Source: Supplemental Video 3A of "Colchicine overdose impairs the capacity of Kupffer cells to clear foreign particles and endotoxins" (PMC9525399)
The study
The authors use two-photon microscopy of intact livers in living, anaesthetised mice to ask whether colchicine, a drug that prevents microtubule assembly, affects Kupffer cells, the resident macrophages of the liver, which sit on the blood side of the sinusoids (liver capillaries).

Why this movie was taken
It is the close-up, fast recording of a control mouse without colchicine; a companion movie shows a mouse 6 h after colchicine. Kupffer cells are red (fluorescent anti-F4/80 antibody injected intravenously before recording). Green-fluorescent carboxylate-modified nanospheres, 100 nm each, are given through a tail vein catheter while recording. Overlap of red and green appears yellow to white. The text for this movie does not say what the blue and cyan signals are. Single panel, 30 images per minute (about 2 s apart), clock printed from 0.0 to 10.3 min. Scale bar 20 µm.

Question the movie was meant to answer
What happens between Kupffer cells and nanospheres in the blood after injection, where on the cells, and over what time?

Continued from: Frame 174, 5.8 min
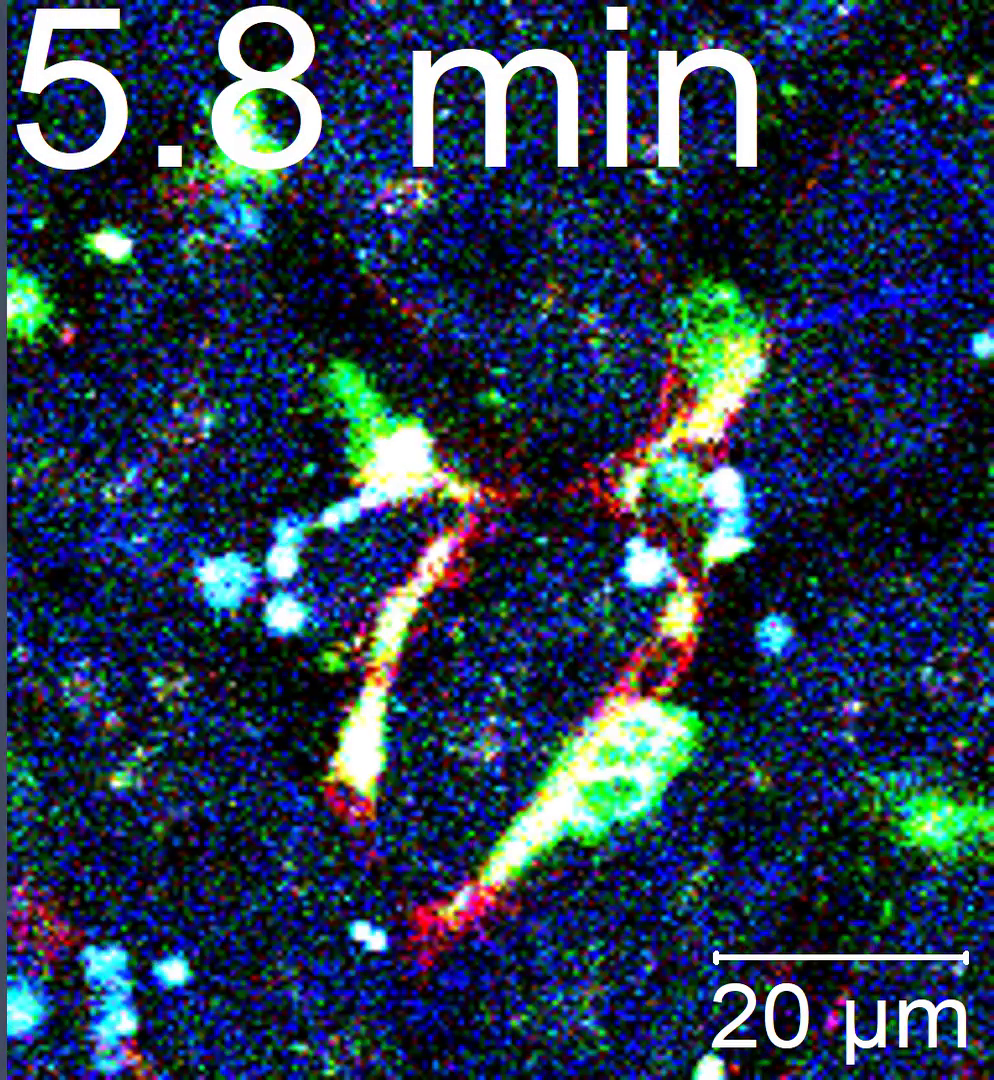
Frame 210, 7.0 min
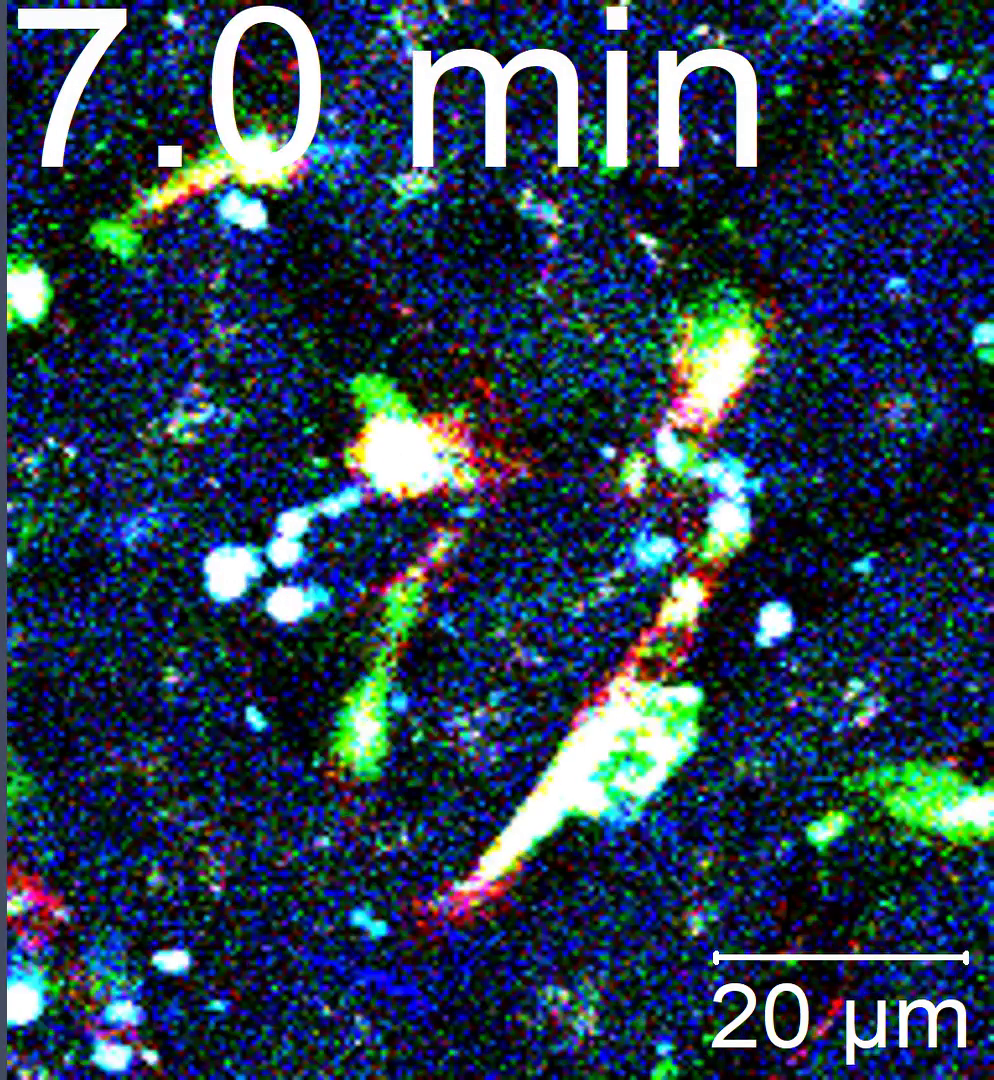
The Kupffer cells mostly hold their catch until 6.6 min, with a little loss at the neighbour's upper tip. The bright outer rim of the tip's cap detaches at about 6.0 min as a small nanosphere body, creeps some 2–3 µm farther out by 6.3 min and is gone by 6.4 min, leaving the cap thinner. At roughly 0.1 µm/s it moved far too slowly for free blood flow, so it was probably tethered material peeling off, consistent with a cap still outside the membrane.

Between 6.6 and 6.8 min the focal plane shifts, so the left cell's enlarged rounded end, broken shaft and dimmed thread are not remodelling. The new depth again brings in the third F4/80 cell, now a long curved body rich in nanospheres along its length, with a small separate nanosphere body beside its end. Here the left cell's lower cargo shows little F4/80, so it extends in depth beyond the labelled membrane or fills the cell's interior; overlap cannot tell which. The neighbour's large body persists with its dim pocket.

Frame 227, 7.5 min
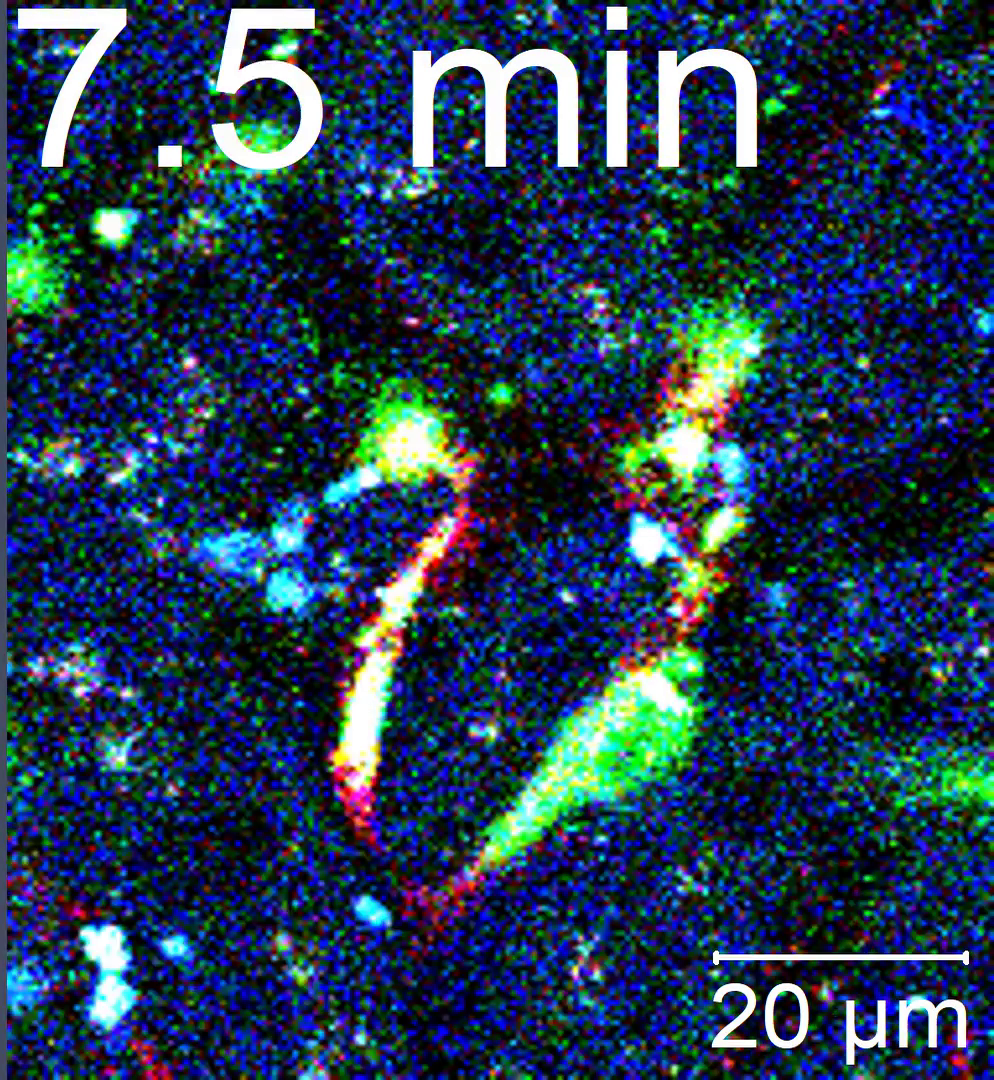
The Kupffer cells retain their catch: deposits on the three cells barely change from 7.0 to 7.3 min, evidence of firm holding rather than of further uptake. By 7.4 min the focal plane has returned towards its earlier depth, so the left cell's restored shaft and the fading third cell are not biological changes. At this depth the left cell's lower cargo is a dense nanosphere deposit about 3 µm wide, filling the full width of the F4/80 outline, with a nanosphere-poor tail beyond it. Cargo spread through the cell would look like this, but so would particles coating its surface, because no separate membrane rim can be resolved around it. The neighbour's F4/80-rimmed cell-body region reappears too. Its large body now lacks the dim pocket, which therefore seems limited in depth, consistent with a vacuole or nucleus beneath particles.

Off these cells, a small nanosphere body moves about 3 µm in roughly 6 s towards a larger, F4/80-poor one, touches it by 7.2 min and is no longer separate at 7.3 min. It probably crept along the vessel wall and merged, but it could have been swept away.

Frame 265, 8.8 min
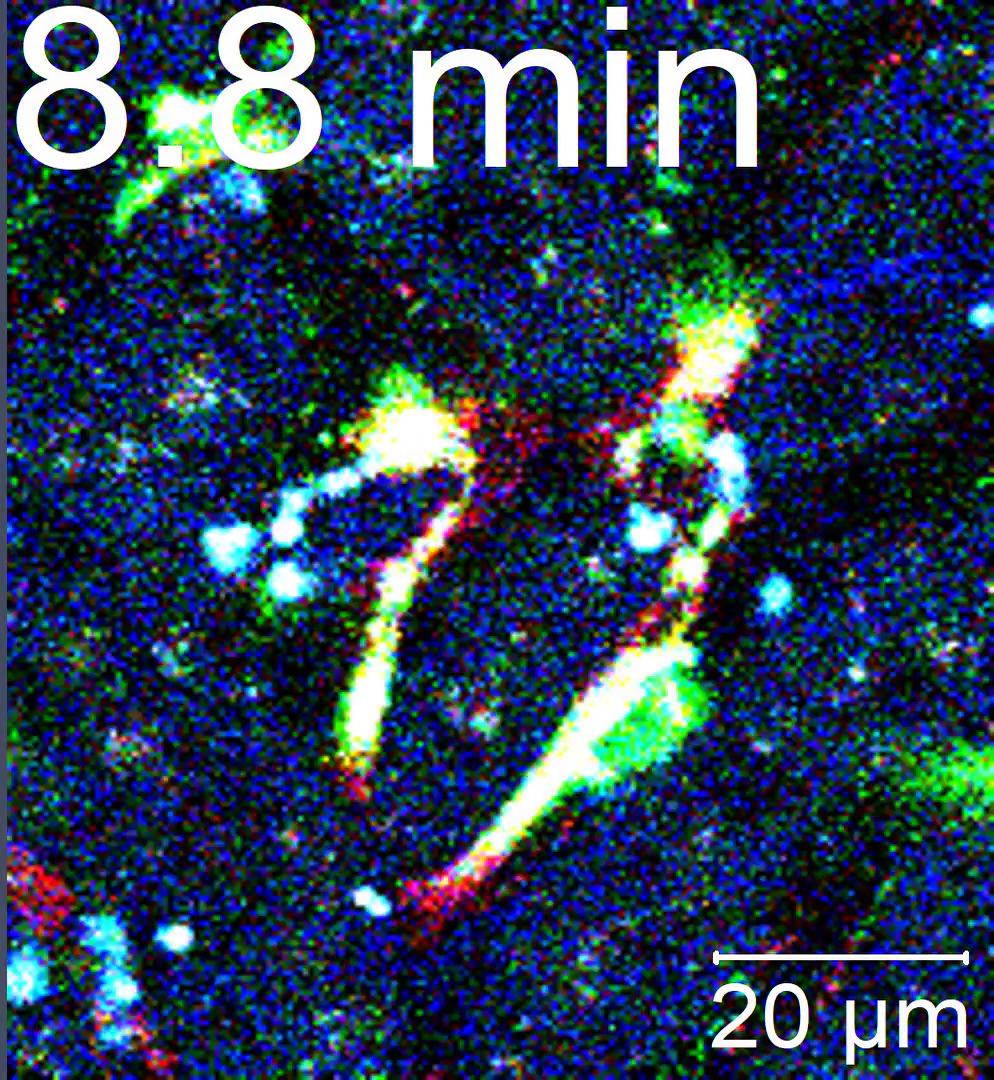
The Kupffer cells hold their catch firmly while looser aggregates pass along them. Total nanosphere signal on both main cells changes by only about 1% from 7.6 to 8.6 min, so most uptake or binding here happened earlier. In the left cell's upper shaft, however, it becomes brighter and more even by 8.5 min, as slow spreading of cargo through the cell would produce.

Two aggregates take the same route past this cell. One crosses the droplets and the flank of the rounded end at 7.6–7.7 min, at about 6–7 µm/s. The other creeps over the droplets at 8.3–8.4 min at 1–2 µm/s, then jumps about 15 µm to beyond that end and vanishes. This is the direction taken by earlier visitors, so it probably marks local blood flow, and the droplet region slows but does not stop them.

Farther up, a small body that has sat still elongates at 8.2 min as its larger, diffuse neighbour disappears. By 8.8 min, with focus shifted again, it forms the end of a curved, nanosphere-rich structure. This lies where the third F4/80 cell was seen before, so the cell has probably come back into view with the small body joined to its end.

At this depth the neighbour's shaft forms a dense band of F4/80 and nanospheres alongside its large body, whose dim pocket returns. The body therefore bulges from one flank, as either an attached cell or part of the macrophage.

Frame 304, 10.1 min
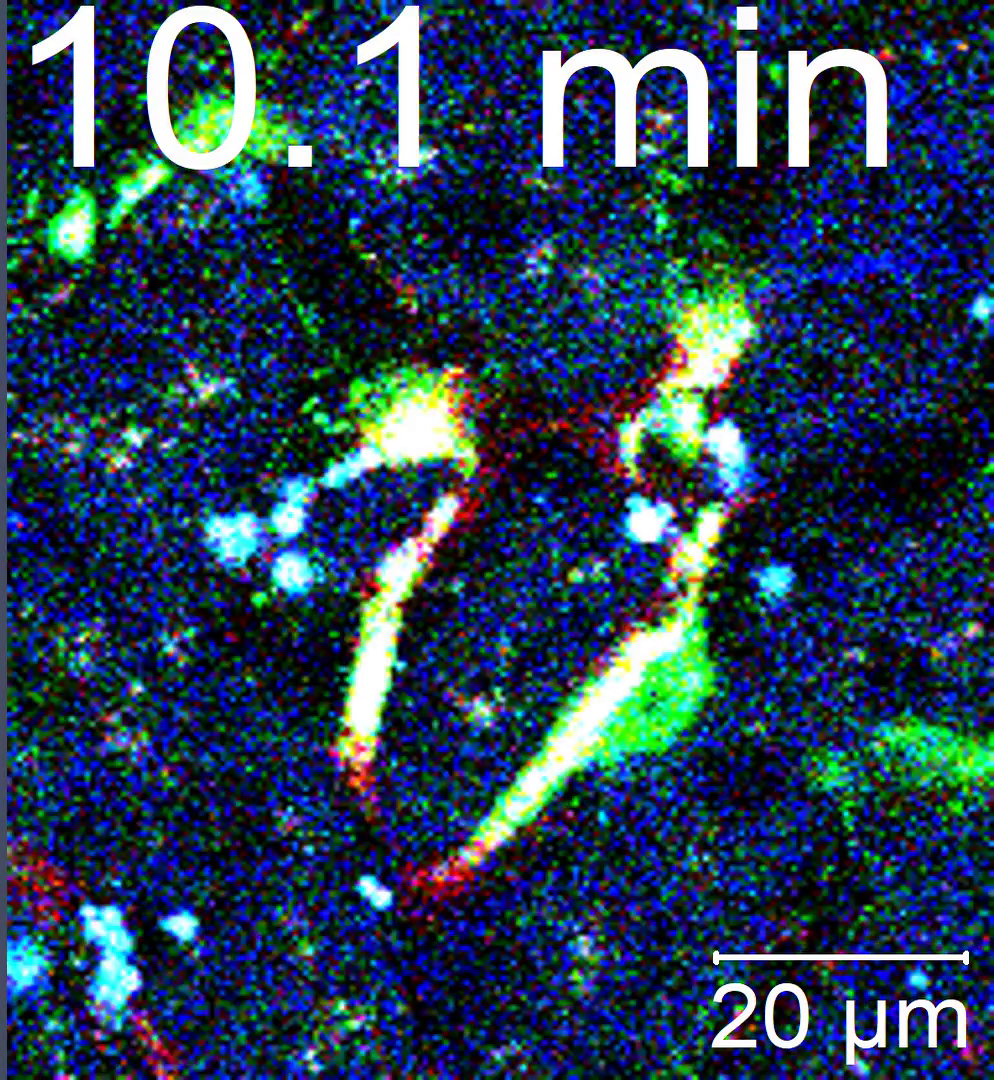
The Kupffer cells keep nearly all their cargo ten minutes after the start, and slow gathering may continue at the left cell's rounded end. A small nanosphere cluster beside that end becomes clearer from 9.0 min, forms a hook about 2–3 µm across by 9.9 min and looks fragmented at 10.1 min. Over the same period the nanosphere haze above spreads into a cap partly overlapping F4/80. The membrane may be drawing in loosely held particles, but slight focus drift could contribute. Along this cell's upper shaft nanosphere signal is now almost as strong and even as F4/80, quite unlike the scattered spots of the first minutes, which fits cargo distributed through the cell. The F4/80 thread toward the neighbour, faint for about a minute before 8.8 min, is visible throughout, suggesting repeated or lasting contact or close apposition.

The third cell stays in view as the curved upper structure, with the small body still forming its end, so that material is held in place. A 4–5 µm nanosphere body is beside its end only at 10.1 min, too recent to call captured. Elsewhere, a bright body seen at 9.0 min is gone by 9.2 min, so some particle-bearing material still circulates.

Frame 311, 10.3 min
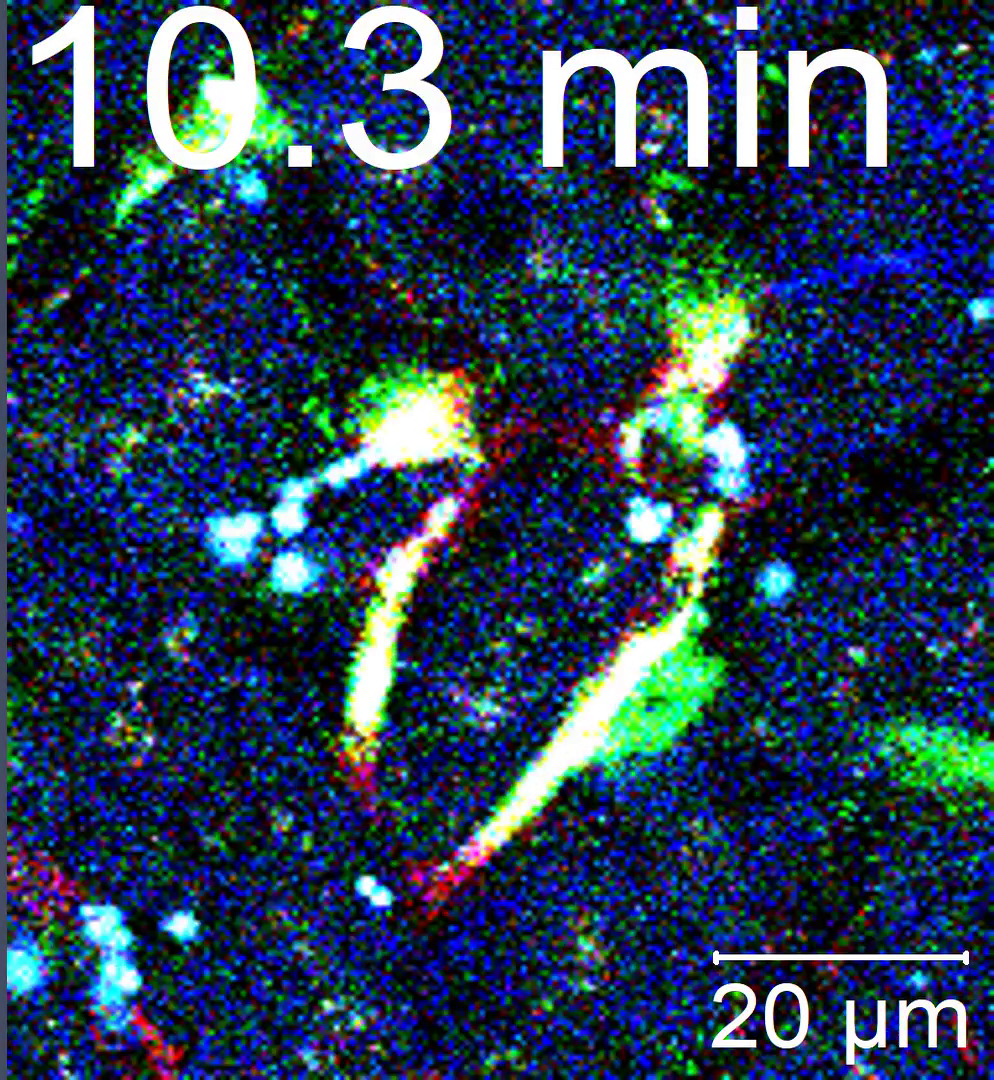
The last notable event is a nanosphere-bearing body reaching the third Kupffer cell and stopping on it. The body seen beside that cell's end at 10.1 min travels along its flank, about 7 µm in the first 2 s and about as far again in the next 2 s, and a compact bright deposit then stays on the cell's upper part from 10.2 to 10.3 min. At roughly 4 µm/s it is about a hundred times slower than blood cells in rat sinusoids (PMC1550823) but too fast for a crawling leukocyte, so the body, an aggregate or blood cell, was probably rolling or tumbling on weak bonds until stronger ones held it. Engulfment cannot be judged in the remaining seconds.

The two main Kupffer cells hold their cargo and their shared thread, with only slight differences that focus could explain. The movie thus shows rapid attachment of aggregates at ends and projections within about a minute, fast accumulation until about 3 min, then much slower gain as the signal becomes more even along the cells, beside continuing brief contacts. Internalisation is likely, but overlap with F4/80 alone cannot prove it.

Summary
Kupffer cells lie in the sinusoids and clear particles from blood; elsewhere this involves receptor binding, actin-driven engulfment and transport to lysosomes. At 0.0 min, F4/80 outlines two elongated cells with about 2% of their area overlapped. Nanosphere specks appear by 0.5 min; from 0.6 min aggregates stop beside the left cell's lower shaft and on the neighbour's, and by 1.1 min spots mark the left cell's rounded end and shaft and both ends of its neighbour. Aggregates then add to those already held, and overlap reaches about half of both cells by 2.3 min. Bodies that creep past the rounded end and vanish show that contact does not ensure capture. By 4.5 min the left cell's side cargo lies in line with its shaft, as engulfment or surface transport would produce. Material visits and peels from the neighbour's upper tip between 4.9 and 6.4 min. Afterwards the main deposits persist and overlap rises slowly to about 80% at 10.3 min. A third F4/80 cell, seen when focus shifts, is also loaded. Focus shifts, especially near 3.7–4.2, 6.6–7.4 and 8.8 min, limit claims about late gain and shape change.

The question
The movie answers partly. It clearly shows two phases: aggregates bind within about a minute (0.0 versus 1.1 min), and signal accumulates quickly until about 3 min, then slowly (2.5, 5.8, 10.3 min). Early capture favours the rounded end, upper tip and parts of the shafts, as separate spots. Later the signal spreads more evenly: in the left upper shaft it grows from a third to over nine-tenths of F4/80 brightness, across the same width. Gradual filling of the cell would explain this. But overlap in one optical plane cannot separate bound from internalised particles, and free aggregates also give signal in the F4/80 channel, so overlap in the brightest deposits is weak evidence. In another study, Kupffer cells had engulfed over 90% of captured yeast by 15 min (PMC6783440), so uptake on this timescale is plausible. Colchicine's effect needs the companion movie.

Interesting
1. A large nanosphere body stays on the neighbour's flank (2.5–10.3 min). It arrives within seconds as lobed material (1.0–1.1 min), which favours an aggregate at first, yet later has a smooth outline and a dim pocket. It could be an aggregate being engulfed into a macrophage bulge, a leukocyte, or an endothelial cell that took up spheres, its pocket perhaps a nucleus or vacuole. Persistence is certain, identity is not. Test with endothelial, neutrophil and nuclear labels in z-stacks.

2. The lowermost tips keep F4/80 but relatively few nanospheres, most clearly the neighbour's (2.5, 5.8, 7.5, 10.3 min). Passing aggregates repeatedly move from the lower shaft side toward the left cell's rounded end, so its sparse tip probably faces upstream. Capture may be polarised by flow or receptor distribution, or cargo may move toward the cell body. The pattern is fairly secure in this plane; its cause is a guess. Test with flow tracers, scavenger-receptor staining and volume imaging.

3. A fine F4/80 thread repeatedly appears between the cells, first at 0.3 min before any particles arrive (also 3.2, 5.8, 10.3 min). It could support contact or exchange, but might be two overlapping processes, and focus changes hide it at times. Confidence is moderate for close apposition, low for function. Test with membrane reporters, electron microscopy and photoactivated cargo in one cell.

